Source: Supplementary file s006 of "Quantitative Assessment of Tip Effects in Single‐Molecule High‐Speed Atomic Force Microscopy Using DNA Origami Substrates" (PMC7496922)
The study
The authors use DNA origami triangles carrying biotin as a single-molecule assay to test whether the rapidly scanned tip of high-speed atomic force microscopy (HS-AFM) affects protein-ligand binding.

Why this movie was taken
It is one of a series of recordings at different line rates and set point ratios. There are no cells. Triangles lie on mica in liquid with excess streptavidin, incubated at least 1 h before imaging. Each of the three trapezoids forming a triangle has one single-biotin site at its centre (monodentate binding) and one biotin-pair site near a corner (bidentate binding). Colour shows height, brighter being higher; bound streptavidin appears as bright spots on the triangles. Single panel, 1×1 µm, 512×512 pixels, free amplitude 3.3 nm. The printed clock runs from 8 to 605 s over 71 frames, about 8.5 s apart, which matches a line rate of 60 Hz. The caption gives no settings; a set point ratio of 0.7 is likely from the file order but unsure. Scale bar 200 nm.

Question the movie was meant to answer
Does streptavidin occupancy of the single-biotin and biotin-pair sites change during about 10 min of continuous scanning, and do the two site types differ?

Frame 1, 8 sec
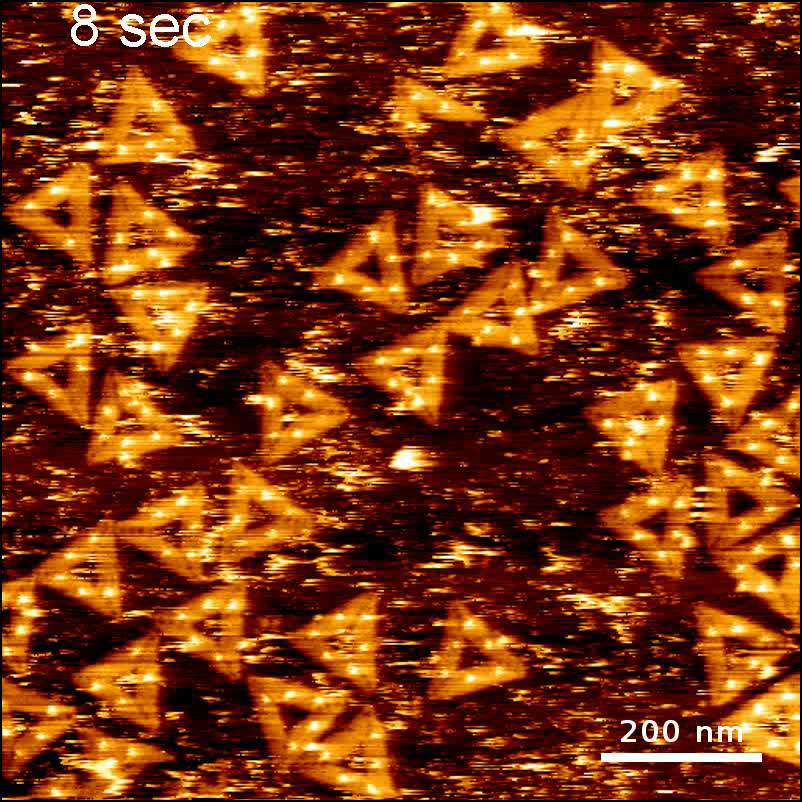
Streptavidin has already loaded most of these DNA origami triangles, as expected after at least an hour with excess protein. Each triangle is a folded DNA scaffold of three trapezoids, probably held to the negatively charged mica by cations bridging to its phosphates. Streptavidin is a tetramer about 5 nm across with four biotin pockets, and in solution its grip on free biotin is among the strongest noncovalent bonds known. A mid-trapezoid site can hold it through one biotin, while a near-corner pair can engage two pockets, so a tetramer that loses one link there could stay tethered and rebind.

The experiment asks whether repeated tip taps break these links faster than dissolved streptavidin refills the sites. On the 29 triangles clear enough to score, about 74 of 87 pair sites and 62 of 87 single sites carry a raised spot. Position tells the types apart: single sites sit mid-arm and pair sites near one end. That end lies counterclockwise of mid-arm in 15 triangles and clockwise in 14, so the DNA has landed on either face. A vacant site might lack its protein or a working biotin.

Between triangles, streaks broken from line to line suggest weakly adsorbed, mobile protein, probably the streptavidin reservoir. The triangles are mostly intact, though one near the top looks incomplete and several touch or overlap, making their sites harder to score.

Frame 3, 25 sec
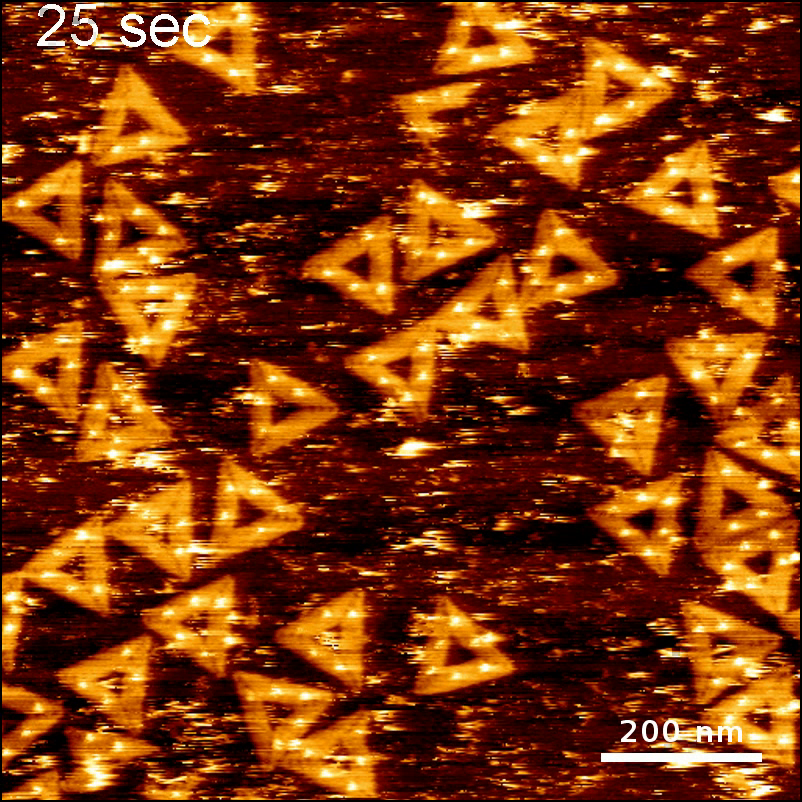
Most bound streptavidin stays in place through these two further scans: the main spots on well-resolved triangles reappear at the same positions along their arms. That fits bonds that outlast tens of seconds of tapping, although a site emptied and refilled between scans would look the same. One possible loss is on the isolated triangle beside the large bright particle, where a spot on one arm is no longer clear; one scan cannot separate unbinding from missed detection.

The DNA is less firmly fixed than the protein on it. Beyond the shared drift, an inverted triangle has closed up against its neighbour, and two near the opposite edge now overlap, probably because their cation bridges to mica break and reform, perhaps with a push from the tip. The incomplete triangle now shows two arms joined in a V, supporting a missing or collapsed third trapezoid.

Unbound protein, probably streptavidin, still flickers between triangles and inside one central opening, so a source for rebinding remains.

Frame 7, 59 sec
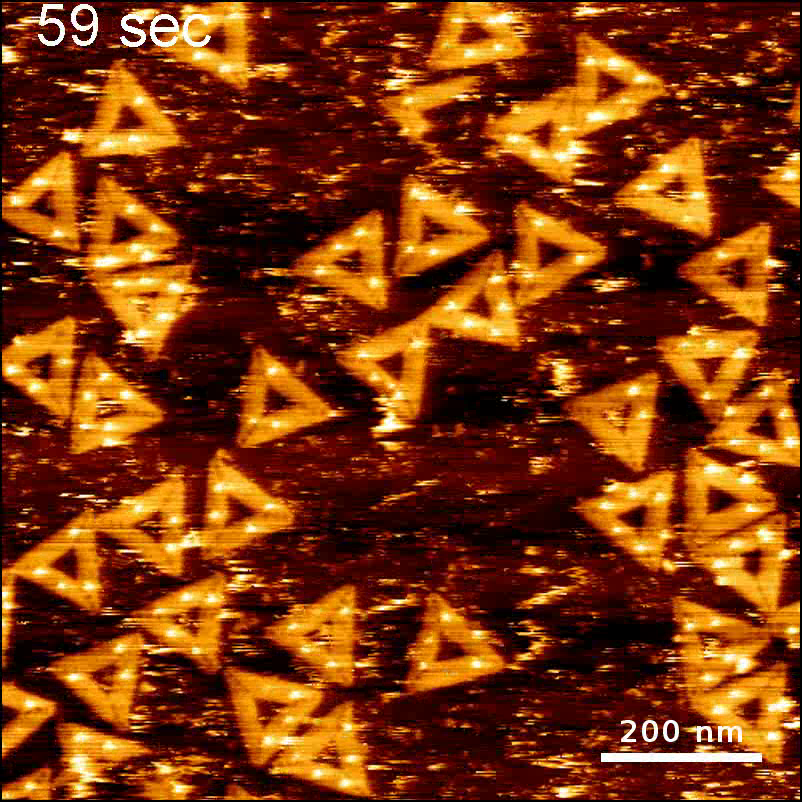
Streptavidin is leaving the single-biotin sites faster than the biotin-pair sites. On the 15 triangles whose pair sites lie counterclockwise of mid-arm, occupied single sites fall from about 30 to 21 of 45 since 25 s, while pair sites stay near 40. On the mirror-image triangles single sites dip less, from about 28 to 23 of 42. A tetramer held by one biotin probably escapes once that bond yields, whereas one held by two can lose a link and still be retained. The movie does not show whether the tip or ordinary unbinding breaks the bonds.

The isolated triangle left of the open area shows the split: two pair sites stay loaded while its mid-arm spots disappear. It also turns clockwise by about 10° between the last two scans, and one in the central cluster pivots the other way, so the DNA slips on mica while keeping paired protein.

One triangle to the right of the open area keeps five spots through every scan, three at pair sites and two at single sites. The opening of its upper neighbour holds flickering protein, probably caged but unbound.

The large particle, too big for one tetramer and probably an aggregate, stays put until 51 s, then appears against a triangle's corner, hiding any site there.

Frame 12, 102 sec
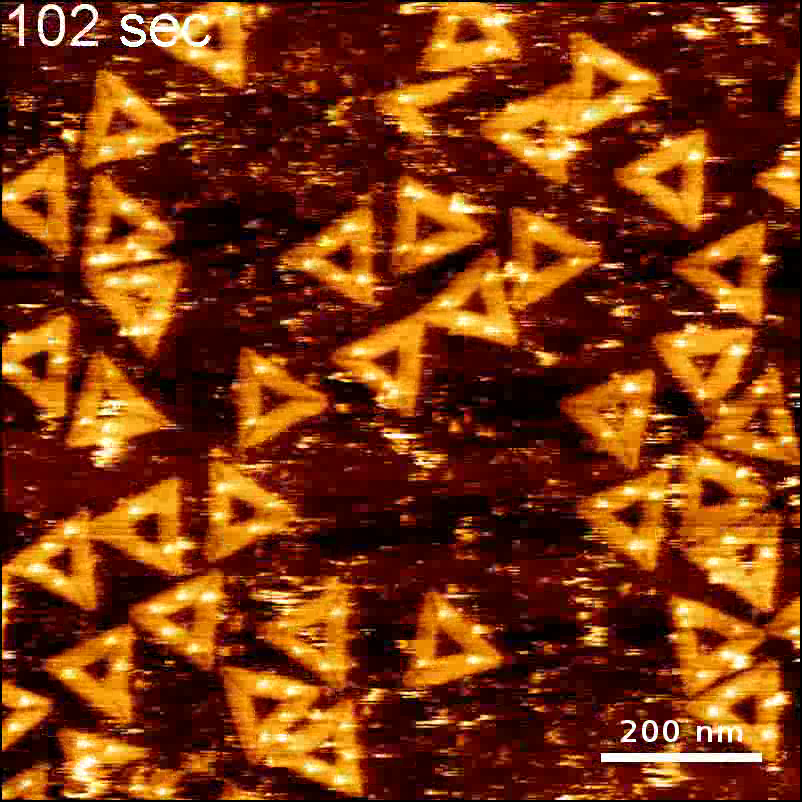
Single-biotin sites keep losing streptavidin, so the two site types now clearly differ on one set of triangles. Where pair sites lie counterclockwise of mid-arm, occupied single sites halve from about 21 to 11 of 45 since 59 s, while pair sites fall only from about 39 to 36. The mirror-image triangles show no such loss: their single sites stand near 27 of 42. Bond number alone therefore cannot explain the pattern; the face on which the DNA landed probably matters too.

The triangle with five lasting spots drops to four at 93 s, when a mid-arm spot goes and stays away, while its three pair-site spots persist. Pair sites are not immune: the inverted triangle at the left loses one near its upper corner by 102 s.

The large aggregate lets go of the DNA while nearby single spots stay. It covers the corner until 68 s, sits clear of it by 76 s, looks divided at 93 s and is only scattered streaks at 102 s, which fits a loose, probably nonspecific cluster. Similar mobile material gathers over the base of a triangle at the left from 93 s, so sites there should not be scored.

The isolated triangle left of the open area rocks back counterclockwise after 59 s.

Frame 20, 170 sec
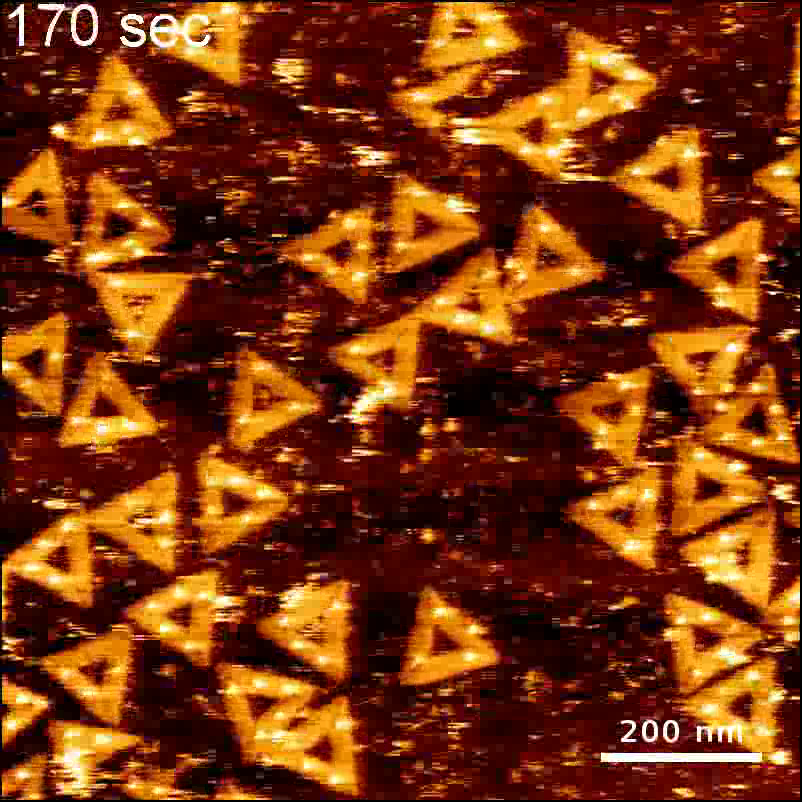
Single-biotin sites on the counterclockwise-patterned triangles are now nearly empty of streptavidin: about 7 of 45 remain occupied, from 11 at 102 s, while pair sites hold at about 37 of 45. Refilling from solution evidently does not keep pace there. The mirror-image triangles still carry about 27 of 42 at each site type.

The inverted triangle at the left shows one such loss. A mid-arm spot on its upper edge, steady until 136 s, is gone at 145 s and stays away. The pair-site spot near its lower corner remains through streaky material and dims slightly by 170 s. At the right, the inverted triangle loses a pair-site spot by 170 s, so two links delay escape rather than forbid it.

The DNA shifts while keeping most paired protein. The upper-left triangle turns clockwise by roughly 15° between 145 and 162 s, and the rightmost of the central cluster swings back clockwise by a similar angle between 110 and 145 s. The pressed pair at the right separates by 162 s, so contact between triangles is probably weak and reversible.

Mobile material clears from the left triangle's base by 110 s. Another cluster appears in the open area and ends against the central group's lowest corner, hiding any site there.

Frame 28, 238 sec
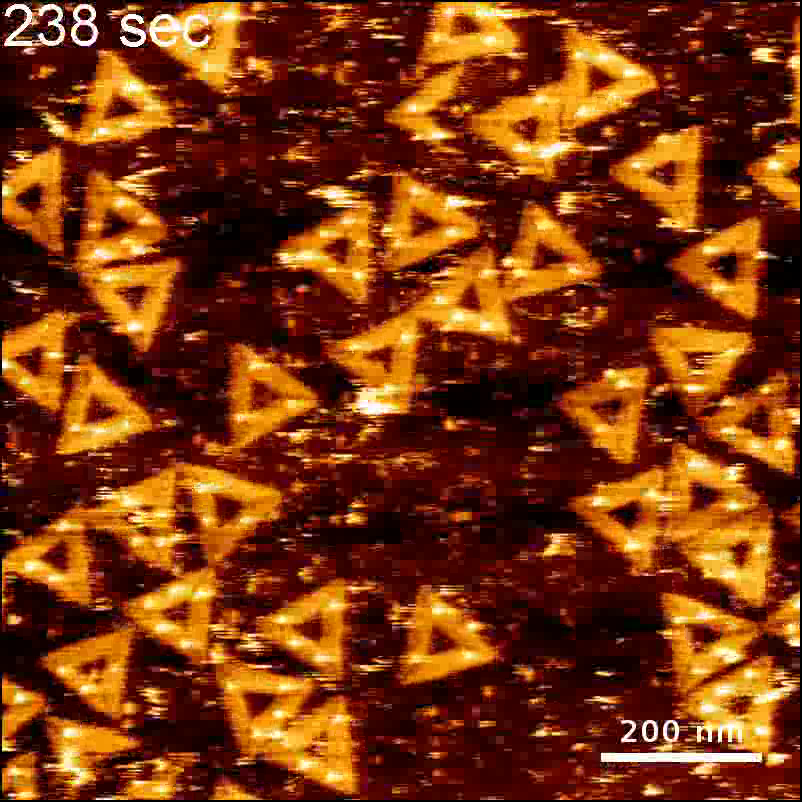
Streptavidin occupancy settles into two levels. On the counterclockwise-patterned triangles, single sites stay at about 6 of 45, barely above the false spots seen at positions without biotin, while pair sites stay near 38 of 45. The fast loss is therefore largely over, and few of these single sites refill despite protein in solution. On the mirror-image triangles, single sites stay near 28 of 42, with some spots going and others returning.

The formerly five-spot triangle at the right completes its change: its last lasting mid-arm spot goes by 187 s, leaving one spot at each of its three pair sites. On the inverted triangle at the left, the pair-site spot below the opening stands out again after looking dim, and it keeps its place on the DNA, consistent with a tetramer that never left. Flicker in this triangle's opening clears over the same period, and the opening of a lower central triangle also empties, suggesting the protein there was only trapped.

The DNA keeps shifting. The inverted triangle tilts counterclockwise by about 204 s, and another at the lower left turns the same way and meets its neighbour by 238 s. The incomplete V separates from the triangle below by 213 s. The cluster at the central group's lowest corner thins, then returns by 230 s.

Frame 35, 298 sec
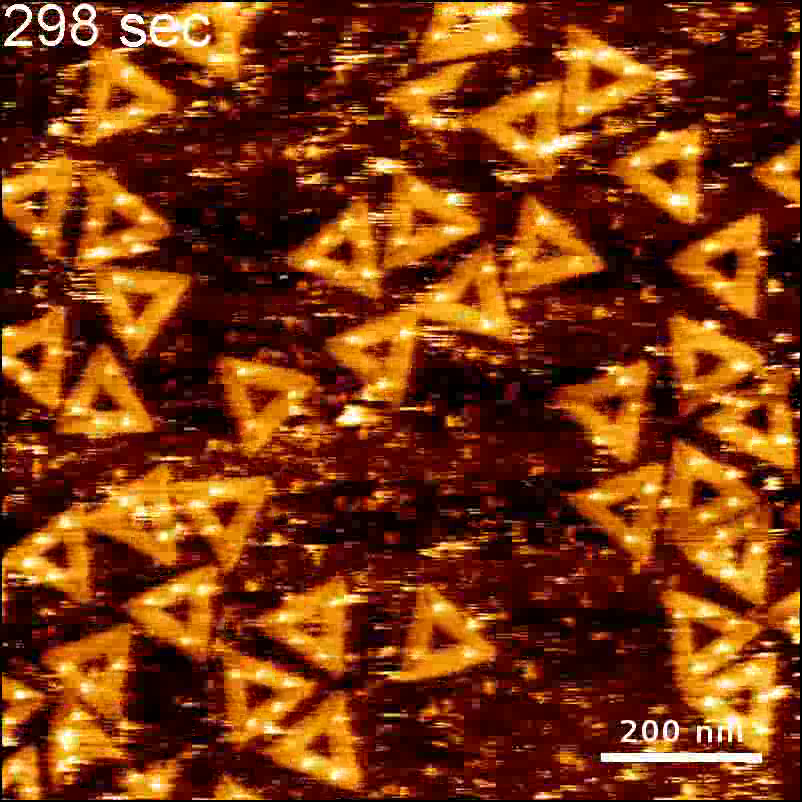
Paired streptavidin stays on triangles while the DNA turns beneath it, which again points to the DNA-mica contact as the weaker link. At the right, a formerly inverted triangle turns clockwise by roughly 25°, mostly by 264 s, and still carries spots at two pair sites. At the lower left, a triangle instead turns counterclockwise by about 25°, and the isolated one left of the open area swings the same way, mainly in the last two scans. These opposite turns fit local slipping as cation bridges reform, rather than one uniform push from the tip.

The contrast between site types holds. Counterclockwise-patterned triangles keep about 40 of 45 pair sites but only 5 of 45 single sites; the mirror-image ones keep roughly 26 of 42 pairs and 29 of 42 singles. A tetramer reached from one face may be easier for the tip to remove, but the movie does not show which face is up.

On the inverted triangle at the left, flicker returns to the opening at 247–255 s, so its clearing was temporary, while the pair-site spot below the opening persists.

The cluster at the central group's lowest corner shrinks and sits beside it by 298 s, consistent with loose attachment.

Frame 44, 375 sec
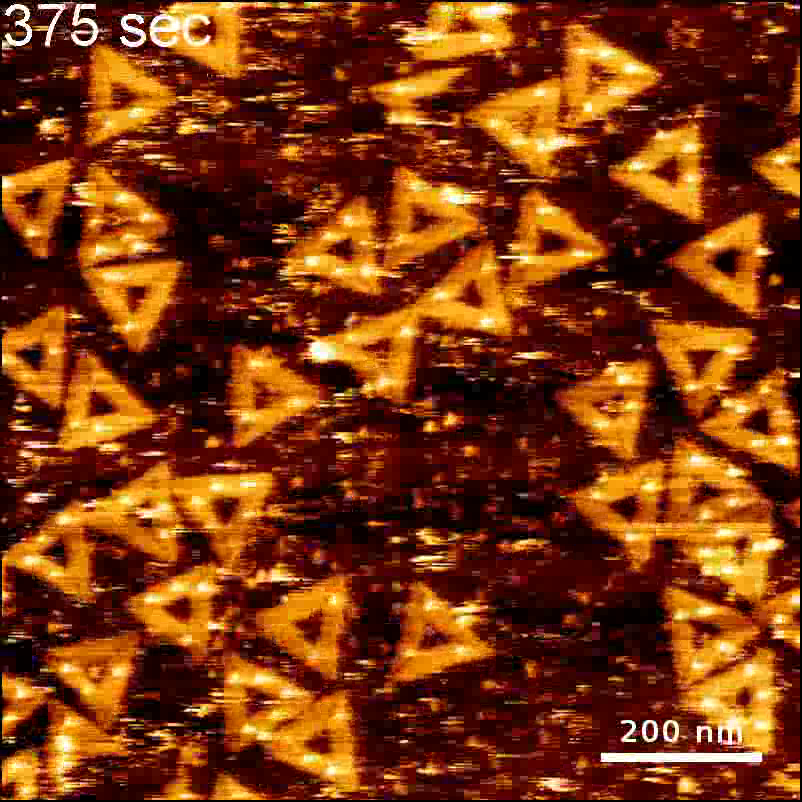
The streptavidin aggregate migrates along a DNA triangle rather than leaving it. From beside the central group's lowest corner, it reaches the triangle's lower-left edge by 315 s and its left corner by 332 s, where it remains at 375 s. It probably slides or hops through weak contacts, perhaps nudged by the tip. It now hides any site at that left corner.

The DNA keeps rocking on the mica. The triangle at the right that had turned clockwise swings back counterclockwise to its inverted orientation, so that turn was reversible. The isolated one left of the open area goes the opposite way, clockwise, between 349 and 366 s. The inverted triangle at the left meets its upper neighbour by 375 s. The incomplete V shows one clear arm in the last scan; loss, folding and movement during the scan all remain possible.

On the isolated triangle at the lower centre, three spots recur at the same places despite streaking along one arm, and all three are pair sites; its mid-arm sites remain empty. Its counterclockwise-patterned neighbours look alike, with about 36 of 45 pair sites but 5 of 45 single sites filled. Two biotins thus still retain protein where one does not, while the mirror-image triangles keep both types at similar levels.

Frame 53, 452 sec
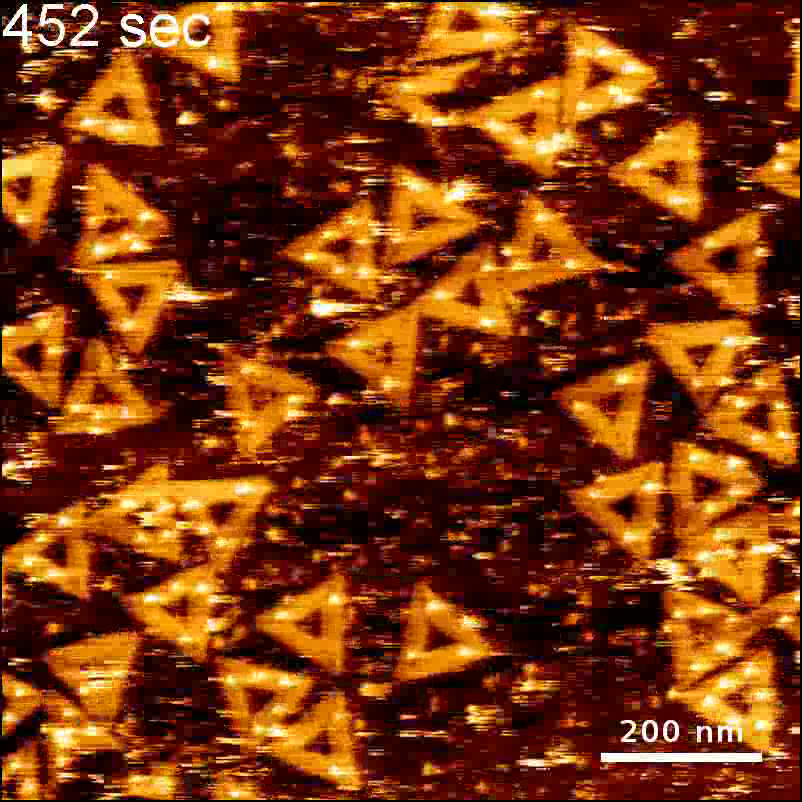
The DNA triangles keep slipping on the mica while most paired streptavidin stays bound. The upper-left triangle turns clockwise by roughly 35°, mainly between 400 and 435 s, probably as its cation bridges reform in a new arrangement. The isolated triangle left of the open area swings counterclockwise by 417 s and back clockwise by 435 s, so its movement remains reversible.

A few pair sites do let go. The triangle beside the isolated lower-centre one loses the spot near its lower corner between 409 and 426 s and stays without it, and a lower-left triangle loses its remaining pair-site spot by 417 s. Overall, pair sites on the counterclockwise-patterned triangles still hold about 37 of 45, against 3 of 45 single sites, no more than false spots at positions without biotin.

The aggregate releases the left corner of the central group's lowest triangle: it is attached at 400 s, clear of it by 417 s and lies farther off at 452 s. That again fits weak, nonspecific contact and exposes the hidden site for scoring.

On the inverted triangle at the left, the pair-site spot below the opening recurs throughout, fitting stable occupancy. The incomplete V shows two arms again by 452 s, so permanent arm loss at 375 s now looks unlikely.

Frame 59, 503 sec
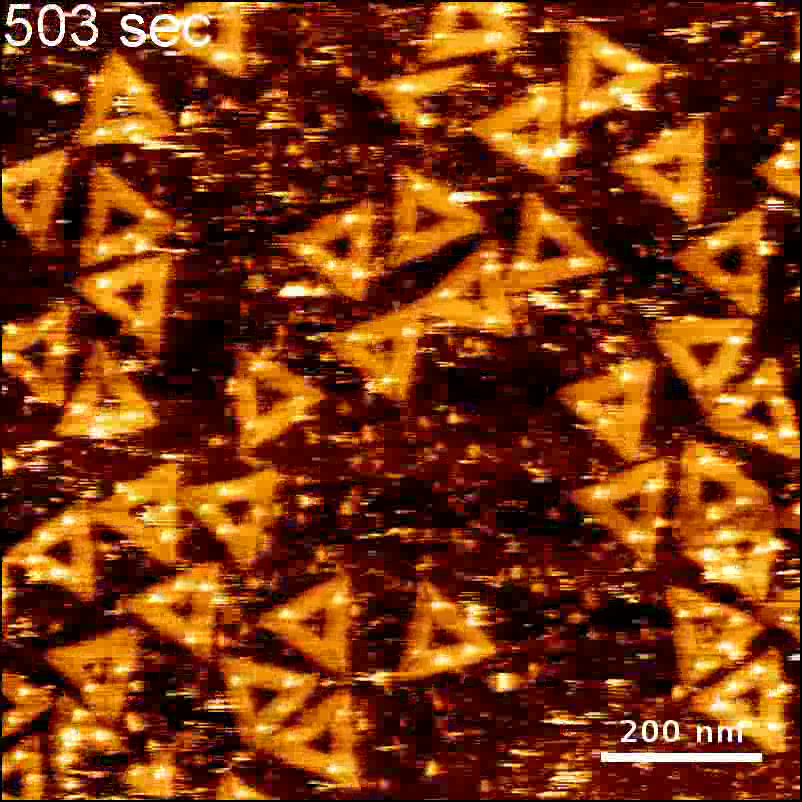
A single-biotin site recaptures streptavidin: on the isolated lower-centre triangle, a mid-arm spot on the base, absent for most of the preceding scans, appears at 460 s and stays through 503 s. The biotin there was therefore still working and the site could refill, but such recoveries are rare on the counterclockwise-patterned triangles, where about 4 of 45 single sites and 36 of 45 pair sites are filled.

The DNA continues to rotate and part while carrying protein. The upper-left triangle turns counterclockwise by roughly 18° between 469 and 477 s, undoing much of its earlier clockwise turn; its new attachment was not permanent. The inverted triangle at the left tilts the same way by about 20°, mostly after 486 s, and the spot below its opening turns with it, supporting protein carried on the DNA over protein lying on the mica.

At the lower left, two merged triangles come apart by 503 s, both still carrying spots, so their contact was probably weak or a partial overlap. Their sites are now easier to score.

The incomplete V again shows one clear arm and a short stub, suggesting a flexible or poorly anchored arm rather than a stable recovery. The aggregate stays off the DNA.

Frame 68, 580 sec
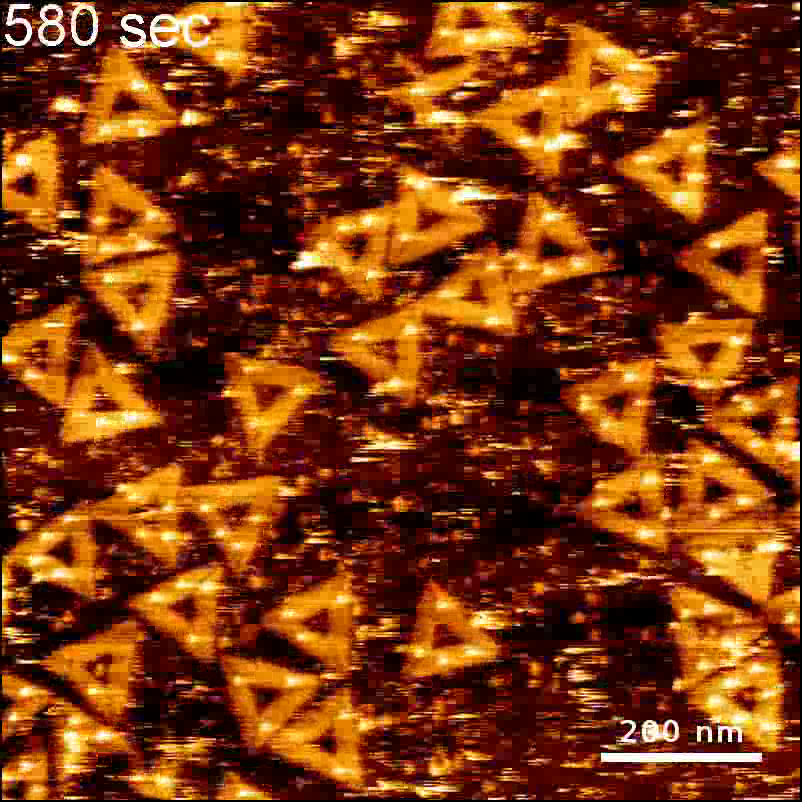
The streptavidin aggregate binds DNA again, this time on the leftmost triangle of the central group. It meets the lower-left edge by 520 s, lies at the left corner by 537 s and is still there at 580 s, hiding any site. Repeated capture and movement along different triangles fit many weak contacts, probably helped by the tip, rather than one firm biotin bond.

The host triangle later closes against its right-hand neighbour, by 571 s, with several spots still in place. The inverted triangle at the left swings back clockwise by 528 s, undoing its recent tilt, while the isolated one left of the open area turns slowly counterclockwise. This again fits reversible slipping on mica.

Two more single sites refill on counterclockwise-patterned triangles: a mid-arm spot returns beside the isolated lower-centre triangle at 511 s, and another on the rightmost of the central cluster by about 560 s. Even so, only about 7 of 45 single sites there are filled against 39 of 45 pair sites, so recapture stays slow compared with the early loss. The mirror-image triangles still hold about 25 of 42 of each. Two triangles at the lower right now merge, and mobile protein streaks across the incomplete V, so these sites cannot be scored reliably.

